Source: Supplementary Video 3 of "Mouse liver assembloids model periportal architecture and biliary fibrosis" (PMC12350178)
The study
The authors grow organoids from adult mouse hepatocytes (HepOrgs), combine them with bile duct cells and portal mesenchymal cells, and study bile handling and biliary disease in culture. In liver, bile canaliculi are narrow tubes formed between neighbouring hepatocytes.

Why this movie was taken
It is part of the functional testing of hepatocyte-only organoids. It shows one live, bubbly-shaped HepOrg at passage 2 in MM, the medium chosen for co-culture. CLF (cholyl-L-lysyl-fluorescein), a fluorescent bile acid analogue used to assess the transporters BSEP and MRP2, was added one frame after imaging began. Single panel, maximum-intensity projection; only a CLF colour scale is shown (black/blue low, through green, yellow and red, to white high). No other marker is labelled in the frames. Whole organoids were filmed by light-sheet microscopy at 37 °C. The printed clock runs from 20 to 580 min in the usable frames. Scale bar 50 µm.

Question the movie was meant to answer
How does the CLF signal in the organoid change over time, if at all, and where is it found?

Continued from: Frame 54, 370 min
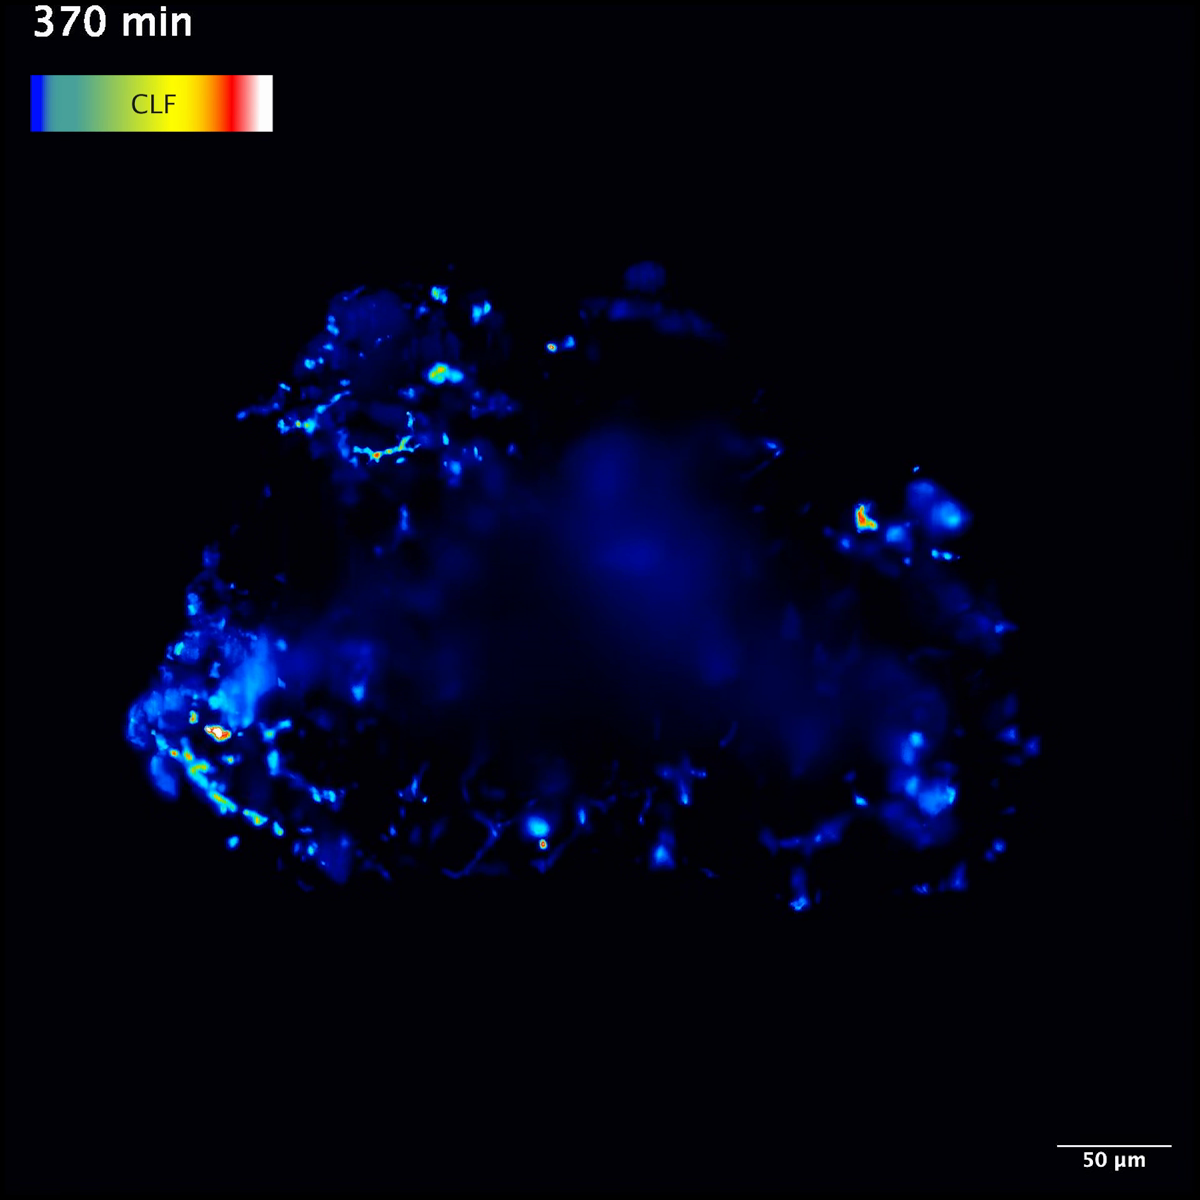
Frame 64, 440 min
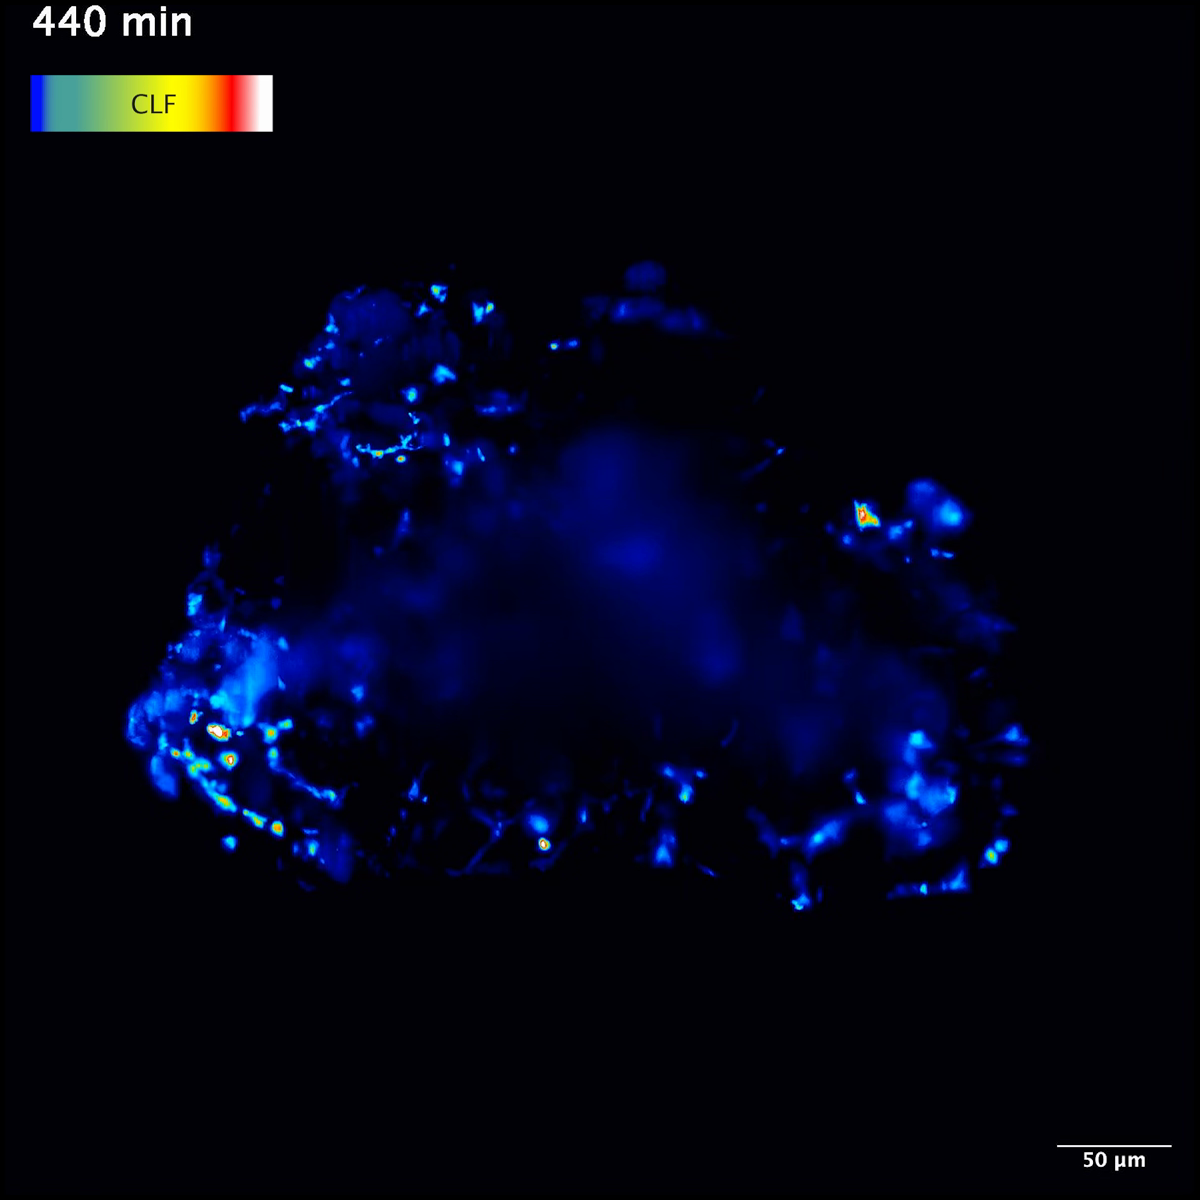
The hepatocytes keep shifting CLF between local sites, with the canaliculi furthest from the lower lobe now gaining most. Along that part of the lower rim, a branched segment widens and brightens from about 400 min, and a pair of foci further out climbs to 440 min, with a neighbouring segment rising too. Export is therefore probably still active seven hours in, although dye moving between segments would look similar. One focus in the adjoining diffuse patch flares around 420 min and dims by 440, as expected of a pocket that fills and then partly empties.

In the upper lobe, the largest pocket shrinks and dims, and the recently refilled line fades slightly. In the lower lobe, what remains of the bulbous pocket narrows to small beads, while the stub beyond it brightens and the straight segment stays lit. Nearby, a site that flared at 40-50 min and flickered since becomes intense from about 390 min and holds. Local constrictions could trap dye at such points, but vesicles or debris remain possible. The lower-rim rounded pocket fluctuates without a clear trend as its small neighbour stays intense, so simple transfer between them is not evident. The central pool is essentially unchanged.

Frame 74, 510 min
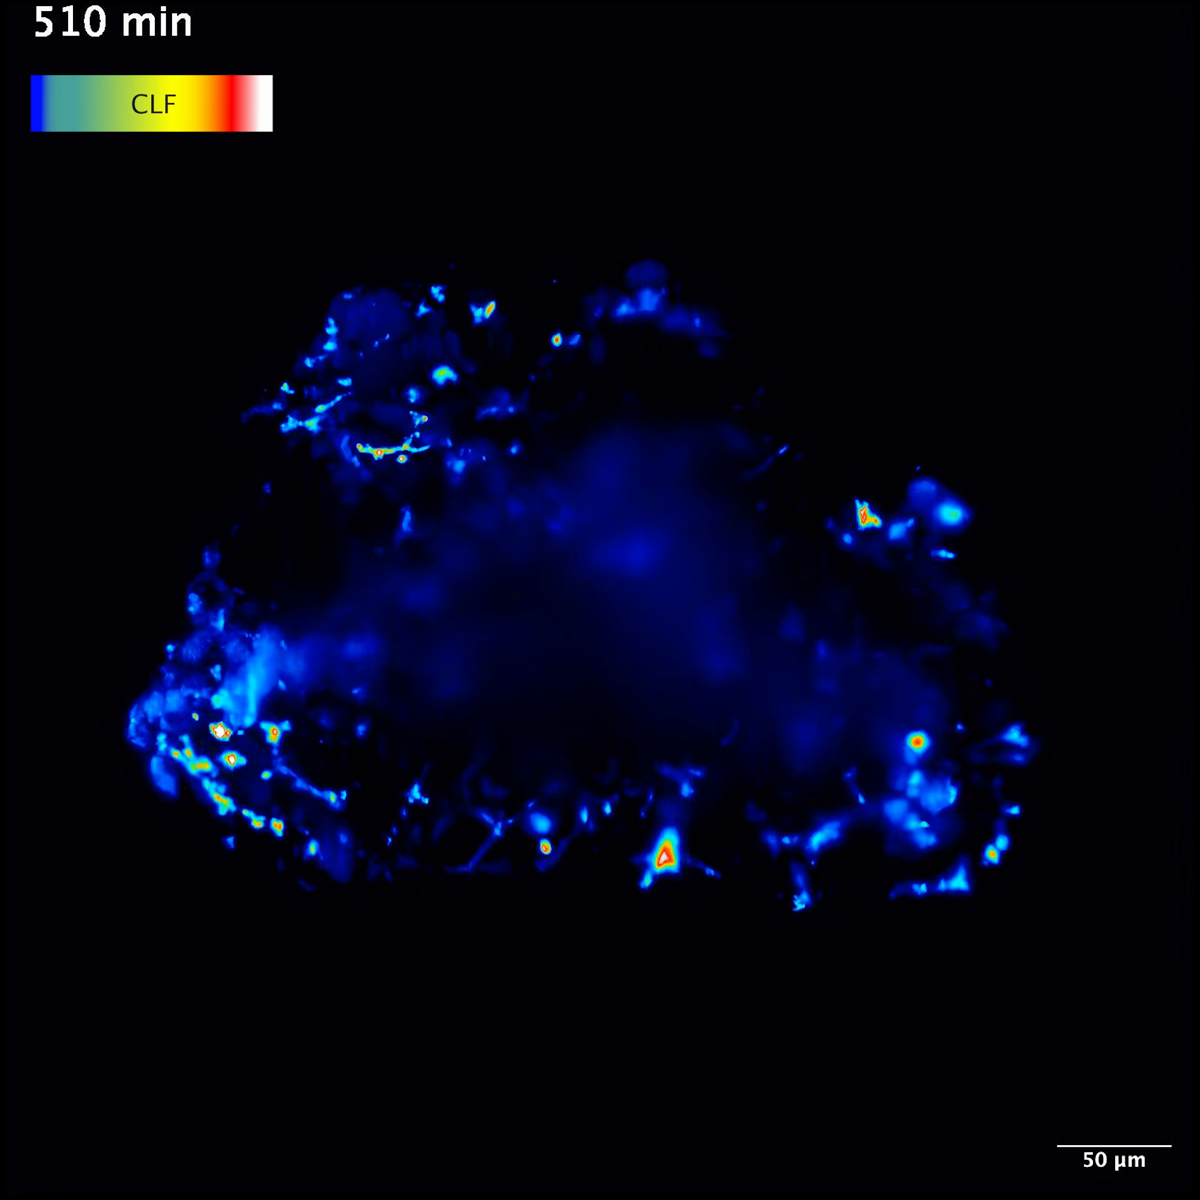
The hepatocytes around one canalicular junction on the lower rim are now filling it faster than it empties. This site, dim at 440 min, starts rising around 460 min and nears the top of the scale by 490-510 min. It becomes a triangle about 15 µm wide and 25 µm long including its longest arm, as expected where canaliculi meet at the corner of several cells. Its arms brighten after the core, from about 470-480 min, and stay much dimmer, so dye may be spreading outward against some restriction, although a dying, dye-filled cell is not excluded. An adjacent inner segment dims by about a third between 440 and 460 min but has regained its signal by 500 while the junction is still full, so a simple transfer from it is unlikely.

A focus in the diffuse patch further along, probably the one that flared around 420 min, brightens strongly after 480 min, supporting repeated filling and release. The upper-lobe line also regains signal and passes its earlier level, and the stub beside the old bulbous pocket intensifies. Such late gains suggest that hepatocytes still export CLF, though redistribution could contribute. The central pool hardly changes, so these local surges do not measurably alter it.

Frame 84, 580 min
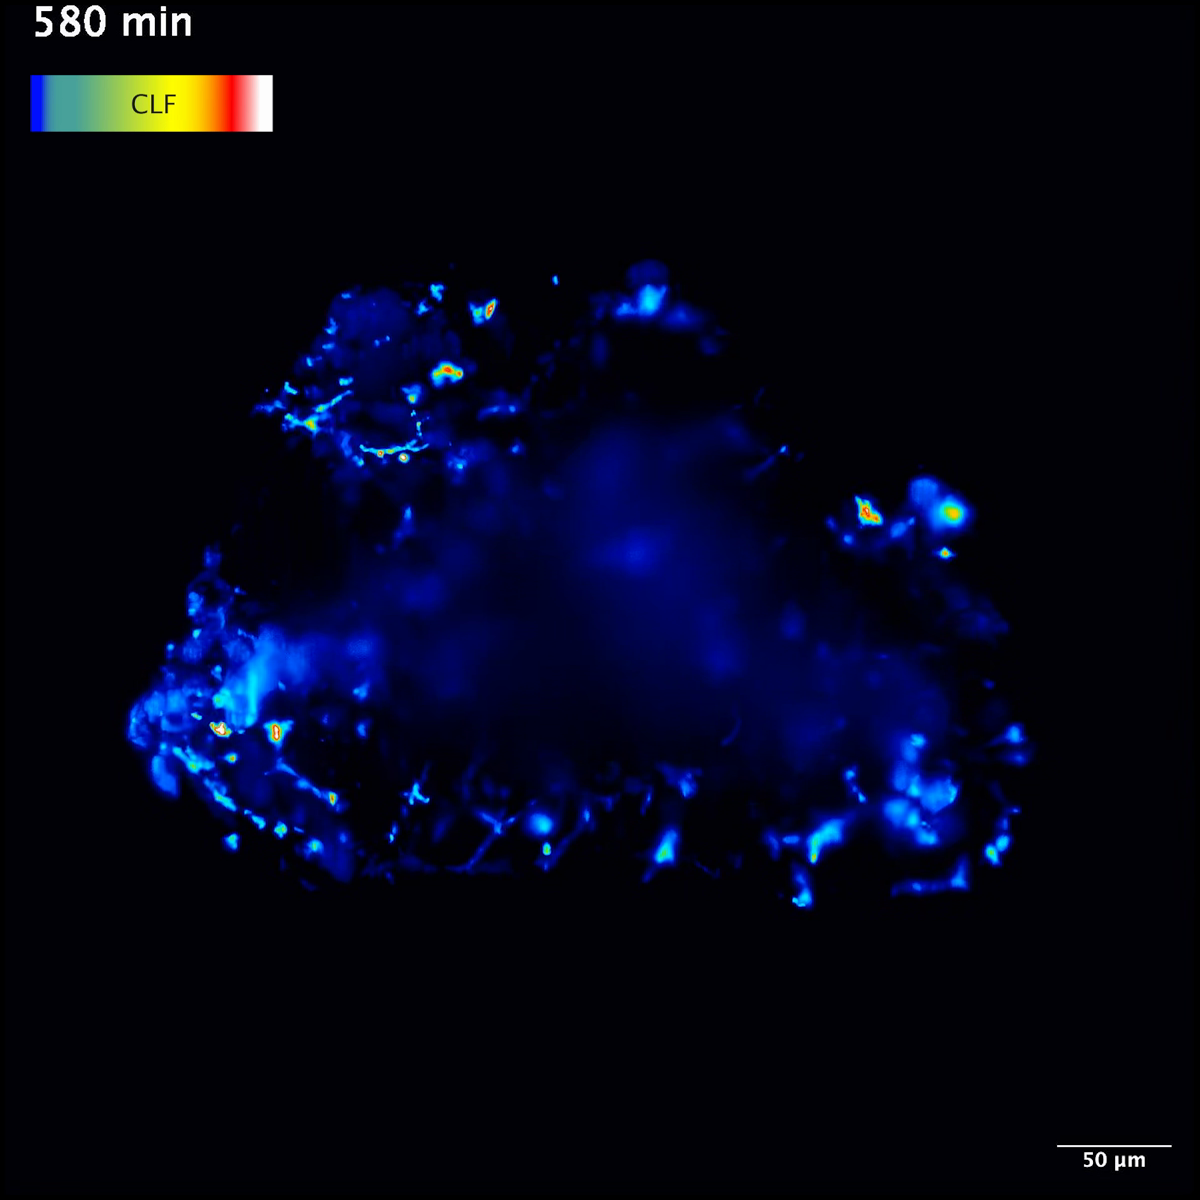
Several of the hepatocytes' overfilled canalicular sites now lose CLF, each within about 10 min. The lower-rim triangular junction, which took tens of minutes to fill, loses most of its bright core between 510 and 520 min, then shrinks unevenly to a narrow, dim wedge. The focus in the diffuse patch holds until 530 min and has largely emptied by 540, and the long-lasting intense focus in the lower lobe drops between 560 and 570. In other hepatocyte cultures, canalicular pockets contract spontaneously every 20-30 min and push their contents into narrower canaliculi (PMC4867683). That could expel the dye here, but the junction's arms dim with it, so leakage, a brief opening elsewhere or rupture of a dying cell remains possible.

The branched segment between the two rim sites gains a hot spot at 520 min, just as the junction dims, and it grows until about 550. It lies some 65 µm away and no passage is resolved, so this may be coincidence. The largest upper-lobe pocket, the far-rim rounded patch and the stub beside the old bulbous pocket also brighten, while the lower lobe's thick edge segment and the upper-lobe line dim. These opposing changes argue against general bleaching. The central pool rises slightly to about 540 min and slips back, so CLF remains most concentrated in peripheral canaliculi and pockets, still shifting locally after more than nine hours.

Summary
Polarised hepatocytes take up CLF, as known from other work through OATP carriers (PMC12169615), and export it into canaliculi sealed between neighbouring cells. This organoid was essentially dark at 0 and 10 min. At 20 min, signal was already confined to thin, branching segments and small foci around the periphery; the network peaked by about 40 min and fell to roughly two-thirds of that by 90 min. From about 70 min, broader pools became visible in the lower lobe, and from about 110 min one in the interior, which exceeded 100 µm by 160 min, rose fast until about 300 min and then only slowly, as its outline blurred into surrounding haze. These pools may be wider lumens, dye-loaded cells or scattered light from deep tissue.

Meanwhile, individual canalicular sites filled and emptied at different times. The lower lobe's hottest focus almost vanished by 110 min and was back within 10-20 min. A bulbous pocket lost about half its peak signal by 160 min, dropped again between 190 and 210 min and partly recovered by 230. A lower-rim junction filled over 460-510 min, then lost most of its bright core within about 10 min. At 580 min many segments still held CLF, so the organoid kept accumulating and redistributing dye, probably through continued export balanced against local outflow.

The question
CLF signal rises and spreads over most of the movie, levelling off after about 550 min. It begins as sparse peripheral segments and foci (20 min), extends through more of the branched network with a faint interior pool (160 min), and covers much of the organoid by 300 min. At 440 and 580 min it remains brightest in compact foci and branched segments near the periphery, with weaker diffuse signal inside.

The movie answers clearly that signal increases, and that much of it has a canaliculus-like pattern. The dark early frames rule out autofluorescence as the main source. It answers only partly where the dye is: without membrane or apical markers, lumens, vesicles and cytoplasm cannot be fully separated. Without inhibitors, it does not show that BSEP or MRP2 moves the dye.

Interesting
First, canalicular sites fill and empty out of step with each other, and several lose their dye within a single 10 min interval, as at the lower-rim junction (510-520 min). This could reflect local pericanalicular contraction, which recurs every 20-30 min in other hepatocyte cultures (PMC4867683). I am fairly sure of the fluctuations but unsure of the cause. Faster volumetric imaging with an actin reporter, with and without ROCK or myosin inhibitors, would test it.

Second, the interior pool rises late and then nearly levels off while canaliculi fluctuate. It may be a shared lumen fed by canaliculi; my confidence is low to moderate. Apical and tight-junction staining, optical sections and photobleaching of the pool would test continuity, and a cell-impermeant dextran would test leakage.

Third, loading is uneven: the lower lobe gains strong, broad signal while other regions stay faint. Hepatocytes there may differ in uptake, export or drainage, or simply lie nearer the objective. I am sure of the unevenness, not its origin. Imaging from several angles, then mapping OATP, BSEP and MRP2 in the same organoid, would separate these.

